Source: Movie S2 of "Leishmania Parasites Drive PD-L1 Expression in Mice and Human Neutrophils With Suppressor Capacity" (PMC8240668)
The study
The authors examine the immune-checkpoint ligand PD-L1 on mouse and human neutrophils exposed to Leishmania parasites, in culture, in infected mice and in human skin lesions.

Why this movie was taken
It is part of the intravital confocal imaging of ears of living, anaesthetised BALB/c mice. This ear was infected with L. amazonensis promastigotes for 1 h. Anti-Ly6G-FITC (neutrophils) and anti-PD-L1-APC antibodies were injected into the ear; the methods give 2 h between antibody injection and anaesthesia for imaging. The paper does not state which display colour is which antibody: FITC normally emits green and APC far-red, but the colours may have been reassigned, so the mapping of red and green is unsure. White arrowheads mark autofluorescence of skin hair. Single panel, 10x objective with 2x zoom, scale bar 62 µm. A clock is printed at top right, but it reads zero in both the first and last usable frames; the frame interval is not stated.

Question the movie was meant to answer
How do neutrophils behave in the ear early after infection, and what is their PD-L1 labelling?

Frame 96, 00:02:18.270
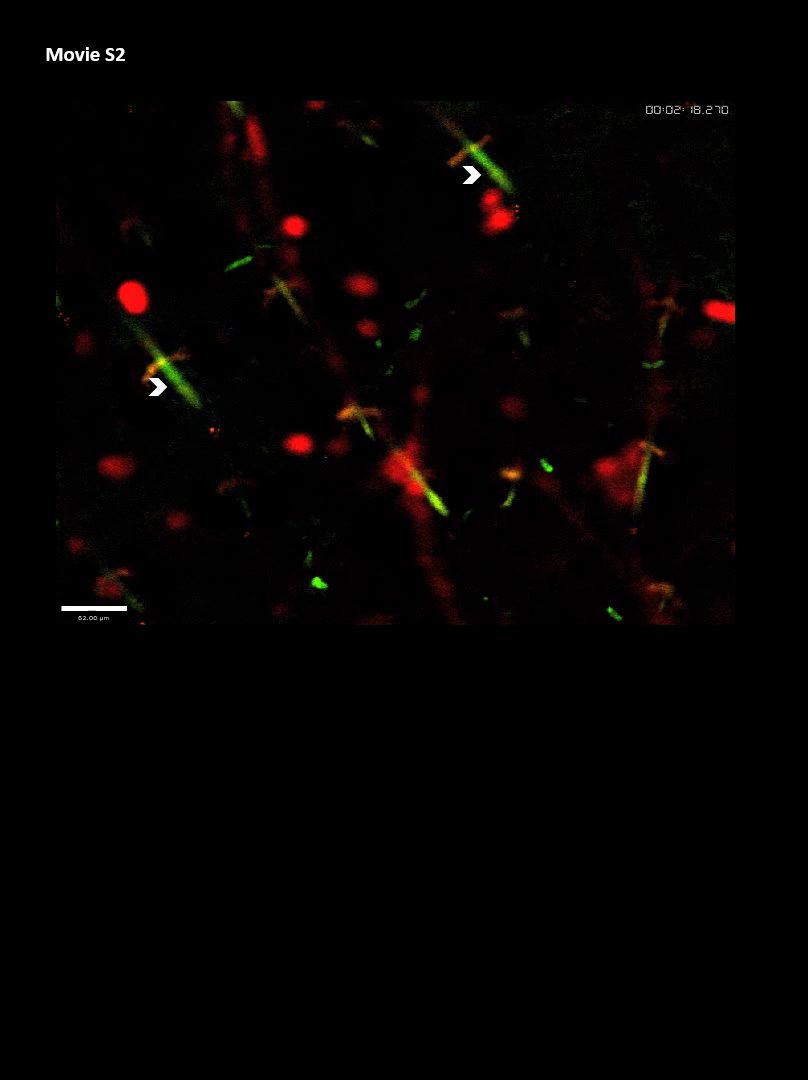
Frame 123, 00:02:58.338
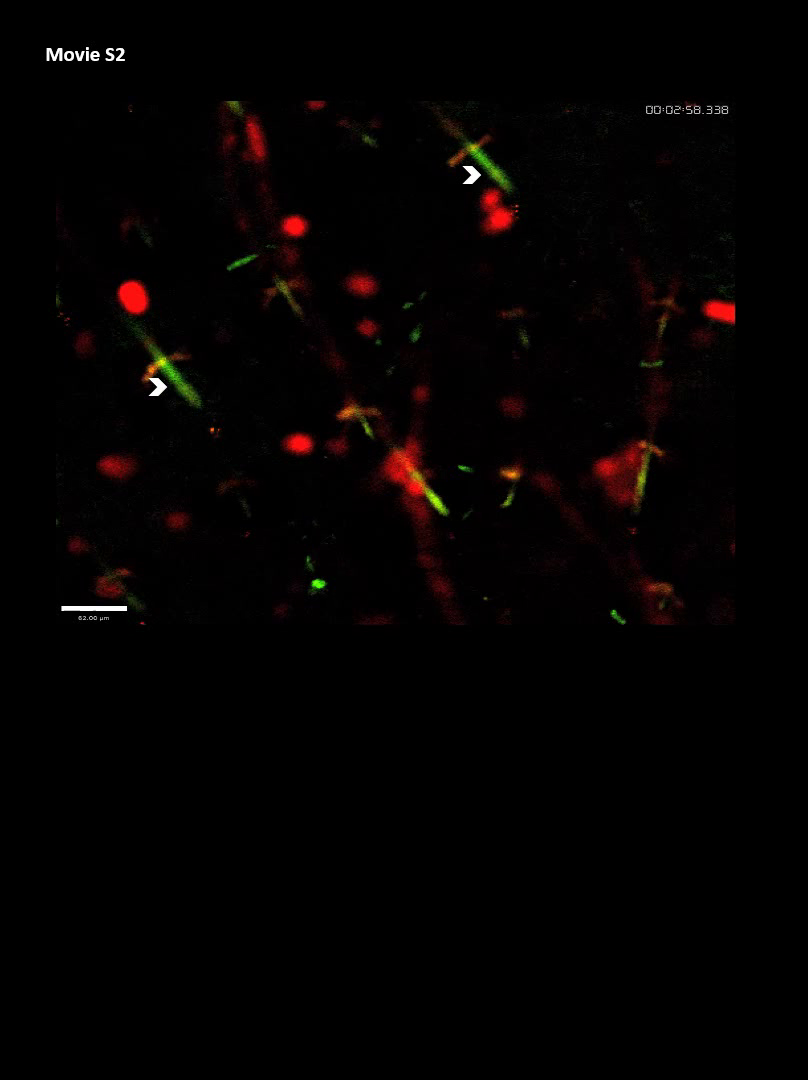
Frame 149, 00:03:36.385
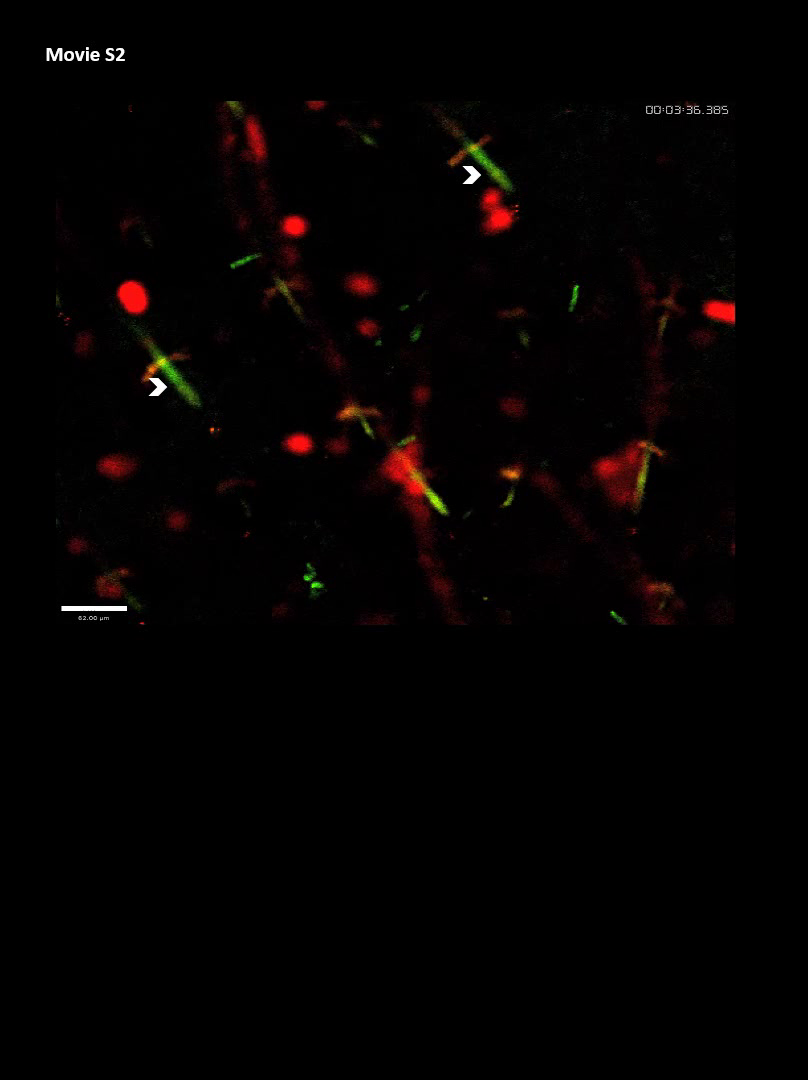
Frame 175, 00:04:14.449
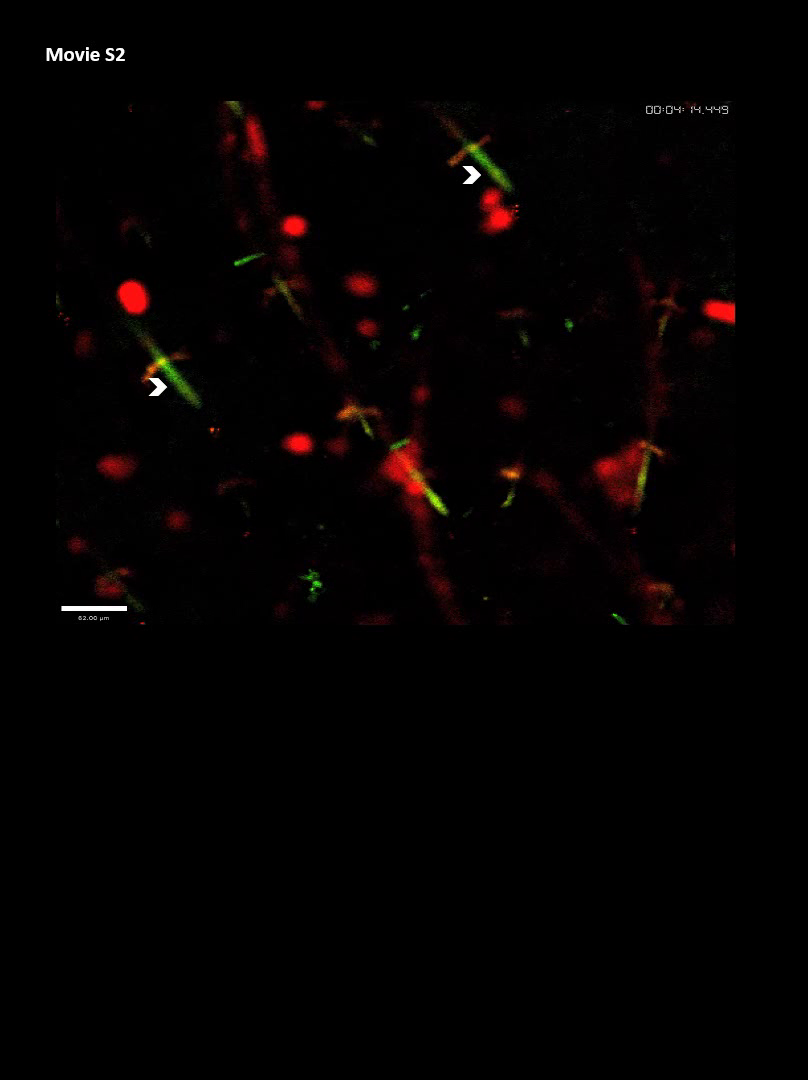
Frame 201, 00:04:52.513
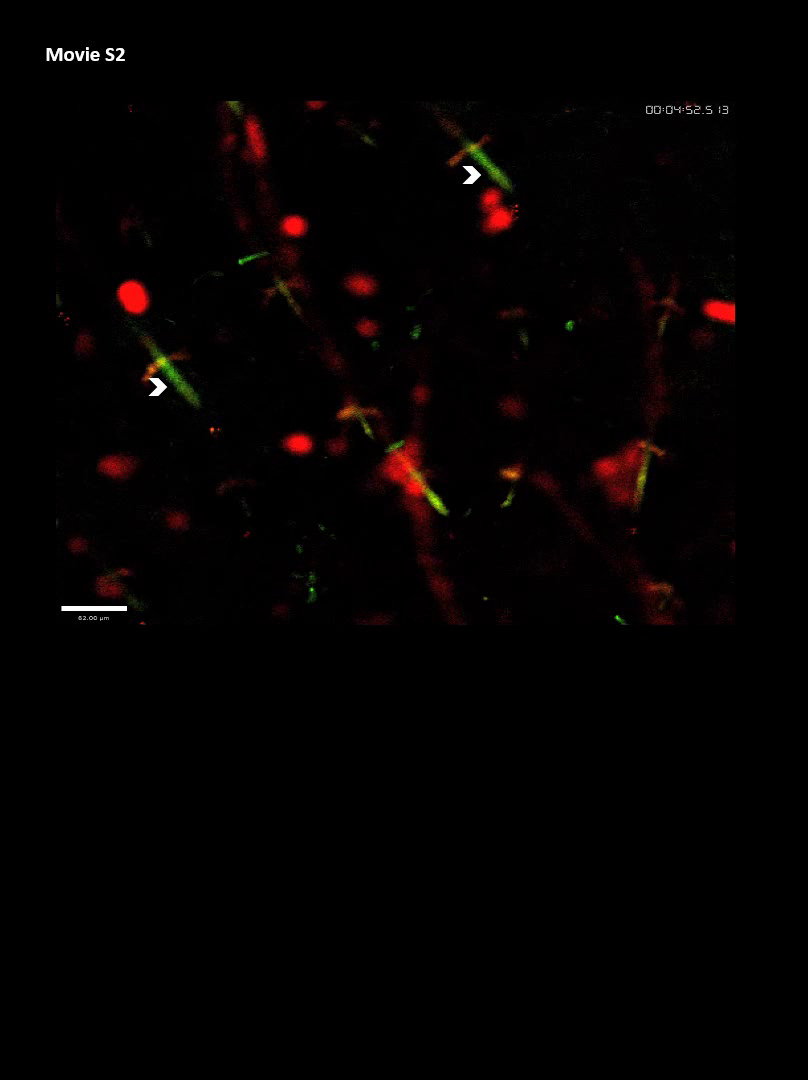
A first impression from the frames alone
One neutrophil probably makes a stop-and-go journey through three or four lodging sites and ends by holding at a follicle. Seen: a bright Ly6G-labelled cell is present at about 1:48-1:50, a compact cell then rests at the band end until about 2:26, a stretched cell is followed in several steps to a site beyond the small follicle, where it rests until 3:14, and an elongated cell sits beside the central large body from about 3:18 to 4:58. Only one such bright cell occupies this route at a time. Moves take seconds and rests last about 30-40 s or more. Known: neutrophils can roll, arrest, crawl inside vessels or be trapped mechanically in narrow capillaries. Inference: it is one cell sampling several vascular sites, with release and re-capture, rather than following a single rolling-arrest-exit sequence. The first and last links (1:50-1:52 and 3:14-3:18) are less secure than the 2:26-2:32 link.

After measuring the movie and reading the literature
One neutrophil probably rests at three successive spots
In one infected mouse ear, one labelled neutrophil probably rests for half a minute or more at each of three spots along a path, moving between them within seconds, and one other cell in the same film makes a similar move, which fits temporary lodging in narrow capillaries, although no vessel was labelled.

The decisive tests, a unique cell label and a vessel dye, cannot be run on this film, so identity and vessel are inferred. The timing test helps only modestly: four linked stays against 0.68 by chance, but one is spurious and three equals the chance maximum.

Seen: green cells (Ly6G by Figure S11) mostly sit still or cross the field between images. A bright cell appears right of the right follicle in two images, lies on the red band two seconds later, and rests at the band's end for about 32 s (frames 79-101). A lengthened cell is then caught at two intermediate positions and rests past the small hair for about 42-44 s (frames 105-134). A dim blob at frame 135, missed by the first reader, bridges the step to a site beside the central red body. There a cell stays at least 100 s, shifting about 16 um, until the film ends.

Corrections: the first stop lasts two images, leaving three lodging sites. The cell is not alone: a second bright cell is nearby at frame 76, so the arrival could belong to either, and a dim object takes rest site 1 at frame 131, before the second hop. Brightness also falls on the first hop. I put one identity across the three rests at 0.8, and 0.55 with the arrival.

How common is it? In this film, one cell makes two hops and a second makes one, three of 19 automatic stay endings; a third clear cell simply vanishes. Movie S1 is the same field at lower zoom, so it is no independent repeat. There, one of two moves checked by eye held: a resting cell ran into a Y fork. Long lodging was seen at one of seven tested sites, and rest sites 1 and 2 were empty for ten minutes.

Hop speeds, if the links are right, are about 7-54 um/s, too fast for crawling. A fork and paths shared between the two films suggest a network of vessels; blood capillaries are the best guess, lymphatics remain possible. Whether narrow bore, adhesion, low flow or bound antibody holds the cells is untested. 'Sampling' and 'holding at a follicle' go beyond the data.

The source paper reports only PD-L1 status in the passages read. The nearest opened paper has neutrophils crawling in and plugging skin capillaries around S. aureus (PMC4192594); prolonged transit through narrow lung capillaries is known. What remains is one cell's sequence of rests in one Leishmania-infected ear, a small new case of a known behaviour.

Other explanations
(1) Different cells succeeding each other at fixed sites: about 0.2 for at least one hop in rests 1-3. FOR: rest site 1 receives another object at fr131; other cells cross; brightness changes; the corrected timing count equals the null maximum. AGAINST: next-image hand-off with intermediate positions. (2) Wrong pairing of the two bright cells at fr76-79: about 0.3; both pairings are geometrically possible. (3) Interstitial migration (the movie title says 'Migration'): about 0.05; tens of um/s is too fast for crawling, but this relies on the links being right. (4) Lymphatic capillary transport: about 0.1-0.15; not excluded, antibody was injected into the ear. (5) Moving in and out of focus: cannot make a stable rest but may explain dim intermediates and brightness changes. (6) Splicing or drift: no sign; clock runs in order and drift is <=0.1 px. (7) Ly6G antibody or anaesthesia causing lodging: untested.

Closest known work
Nearest, opened by passages: PMC4192594: Gr1-labelled neutrophils crawl in and plug skin capillaries around S. aureus, integrin dependent, without leaving. Same: neutrophils held inside skin capillaries. Differs: crawling counted, not serial release and lodging. Left as new: one cell's sequence of three rests in a Leishmania-infected ear. Also opened by passages: PMC12126238, neutrophils deform with prolonged transit through narrow lung capillaries, passage through many segments cited; PMC12077900, lung capillary retention after kidney injury; PMC8302578, L. major skin, Ly6G loss delays neutrophil entry. Seen as abstracts only: PMC8962364, PMC13334891, PMC8754422 (capillary stalling in brain), PMC11710767 (anti-Ly6G reduces stalls, which makes antibody effects relevant here).

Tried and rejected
Automatic linking in Movie S1: 28 links of 112 stay endings against a null mean of 9.5, max 29 (p = 0.007). Rejected as evidence: about half lie in the first ~20 noisy frames, and 1 of 2 links checked by eye was false. S2's printed p = 0.000 refers to 4 links including a spurious one, so it is not used. Red as a sign of PD-L1 on the cell at rest 3: red rises 52->70, but the red/green ratio (~0.35) is like other resting cells (~0.25-0.4), so bleed-through or video colour coding is as likely. Rest sites 1 and 2 as permanent trapping points: not supported, unused in S1. General reuse of lodging sites: not supported, 1 of 7. Movie S4 as a repeat: not scored.

